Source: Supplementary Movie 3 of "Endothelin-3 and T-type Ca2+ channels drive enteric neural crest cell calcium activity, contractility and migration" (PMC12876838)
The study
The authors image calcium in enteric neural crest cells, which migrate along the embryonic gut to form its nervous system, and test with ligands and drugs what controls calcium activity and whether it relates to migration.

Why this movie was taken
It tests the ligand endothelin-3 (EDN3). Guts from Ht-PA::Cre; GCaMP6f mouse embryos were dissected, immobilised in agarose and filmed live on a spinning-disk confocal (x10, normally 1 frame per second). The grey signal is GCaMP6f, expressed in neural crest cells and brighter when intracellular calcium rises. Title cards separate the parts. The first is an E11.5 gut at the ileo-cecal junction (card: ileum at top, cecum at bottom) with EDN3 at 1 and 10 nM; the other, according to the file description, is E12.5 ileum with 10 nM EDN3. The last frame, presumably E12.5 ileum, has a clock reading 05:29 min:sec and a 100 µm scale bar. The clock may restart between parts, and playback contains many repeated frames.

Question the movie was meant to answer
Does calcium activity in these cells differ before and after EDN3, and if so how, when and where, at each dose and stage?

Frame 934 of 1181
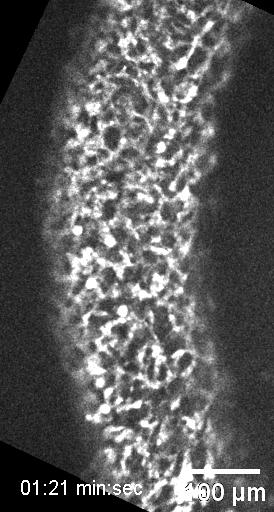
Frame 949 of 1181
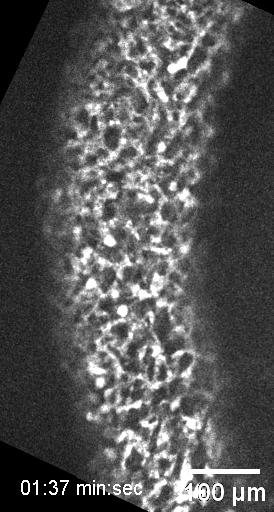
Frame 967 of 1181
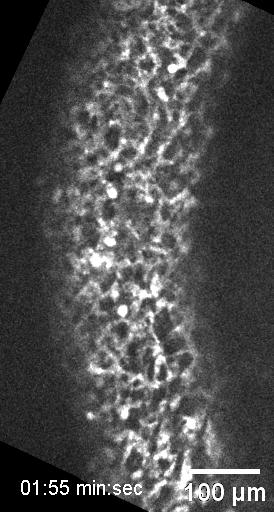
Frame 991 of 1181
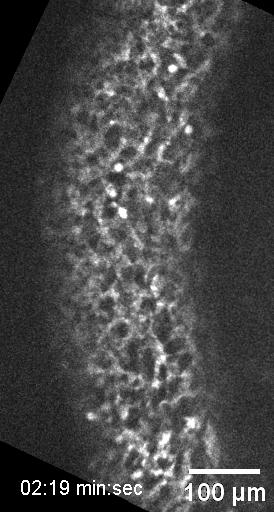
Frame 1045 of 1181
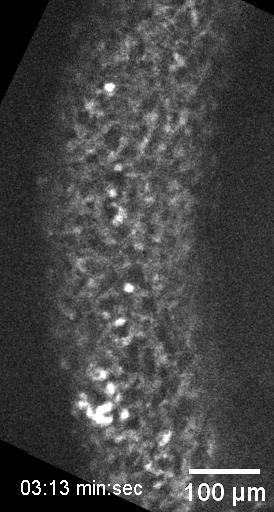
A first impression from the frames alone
A slow calcium wave from a single origin follows the network-wide response. From the flank group, cells farther up the flank peak at about 03:15, lower-centre strands from 03:21 and cells near the opposite flank at 03:23-03:27. This covers about 150 µm at roughly 10 µm/s, weakening with distance. The first response differed: it began at many separate points on both sides and skipped quiet neighbours. The same network therefore shows two modes, a scattered externally imposed response and a neighbour-to-neighbour wave. ATP relay or gap junctions are guesses for the wave.

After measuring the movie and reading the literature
A local calcium wave after the endothelin surge
In one embryonic gut, about two minutes after a gut-wide calcium response to endothelin-3, one small group of neural crest cells lit up and a weakening calcium wave spread about 150 micrometres, a kind of event the authors already report as rare in these cells.

What cannot be tested comes first: there is one wave in one E12.5 gut, sampled every 2 s, with only seconds of baseline and no blockers. Neither its cause nor any link to EDN3 can be decided here.

The wave itself is real. A spot on the lower left flank rises at 191 s; two seconds later a disc of neighbours is lit, and activity then moves up and across the gut. The tissue stays still to 0.15 pixel. Onset rises with distance. Because I first took the origin from the wave itself, I repeated the test letting every window choose its best origin: the wave scores 0.76, and 29 other windows at most 0.54; held-out tiles give 0.74.

The description needs changes. The reader's 10 µm/s is a fair average to the far flank, but not a steady speed. A dense core spreads at about 21-25 µm/s, then comes a lull, then a weaker, patchy group 74-119 µm away at 199-203 s. The lull appears in 12 of 12 analysis settings. One wave in two stages is likelier than two bursts, but both fit.

The proposed contrast, scattered surge against neighbour-to-neighbour wave, is only partly upheld. The surge runs inward from both gut edges, as expected for ligand entering from outside (inference), and Movie 8's ATP response also starts at one edge. With one measure for both, neighbours are no better ordered, relative to the whole, in the wave than in the surge (0.80 against 0.62-0.69). The firm difference is geometry: one inner origin against the edges.

The event is probably ordinary. The paper says transients sometimes propagate radially to neighbours and gives an E11.5 rate; over this gut's area that predicts about one to three waves in the three minutes after the surge, and one clear wave is seen. Movies 1 and 2 show cluster flashes without ligand, but I could not show that they spread: their scores do not exceed event-free windows. Support for 'ordinary' therefore rests mainly on the paper's statement, and its rate is for another stage.

The paper does not point out this wave in Fig. 2b, S5, S9 or S14. The nearest opened paper is the source itself; Hao et al. 2017 could not be opened. Astrocyte waves with fast inner and slow outer zones are analogy only. What is new is one E12.5 example after the surge. Counting waves before and after EDN3 in the authors' 13 E12.5 samples at full rate, with purinergic and gap-junction blockers, would settle its meaning.

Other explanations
1) Tissue motion/refocus: ≤0.15 px, rest of field unchanged; under 2%.
2) Chance clustering of independent flashes: wave 0.76 versus maximum 0.54 in 29 windows, local rise 67 versus next 20; under 3% for the core. Beyond about 120 µm responders are few; about 30% that some are coincidental.
3) Late pocket of EDN3: ligand response came from the edges 2.5 min earlier and the paper says 10 nM could not retrigger the surge in 6/6; about 5%. Not tested directly.
4) Two separate bursts rather than one wave in two stages: the lull in 12/12 settings allows it; bridging traces at 53-79 µm and the timing are against it; about 20%.
5) A wave promoted by the preceding surge (EDN3 or released ATP): cannot be tested with n=1 and no baseline; about 15-20%, overlapping with the main explanation.
6) Damaged cell at the origin as trigger: a small bright cell sits nearby before and after; untested.

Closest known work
PMC12876838 (source, opened): same radial multicellular wave type with a rate, E11.5, unstimulated; differs in stage, no mention of one after the EDN3 surge, no speed. Left as new: one E12.5 example after the surge, with its time course. PMC11363105 (opened): E11.5 activity, cites Hao et al. 2017 for purinergic dependence; no such wave found in the passages read. Hao et al. 2017: not found in PMC, not opened; probably the first description, known only through citations. PMC5640625 (opened): astrocyte waves, 22.6 µm/s near (gap junctions) and 9.3 µm/s far (diffusing ATP); similar numbers, different cells, mechanical trigger; analogy only.

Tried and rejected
Motion/refocus: rejected. Chance order: rejected for the core. Constant 10 µm/s front: rejected. Better neighbour order in the wave than in the surge: not upheld with one measure. Repeats in Movies 1 and 2 as ordered waves: not upheld; only cluster flashes. A second E12.5 event at about 245-271 s, upper left, scores 0.54, the highest control; possibly a small local spread, not clear by eye. Movie 3 1 nM burst at frame 315: too fast to order. Apparent hits at Movie 1 frames 101-103 and 513 lie near section starts; the 513 hit is a section cut. One control loop failed on even frame numbers and was replaced by a check. Not possible here: full 1 Hz data, replicates, blockers, E12.5 baseline wave rate.

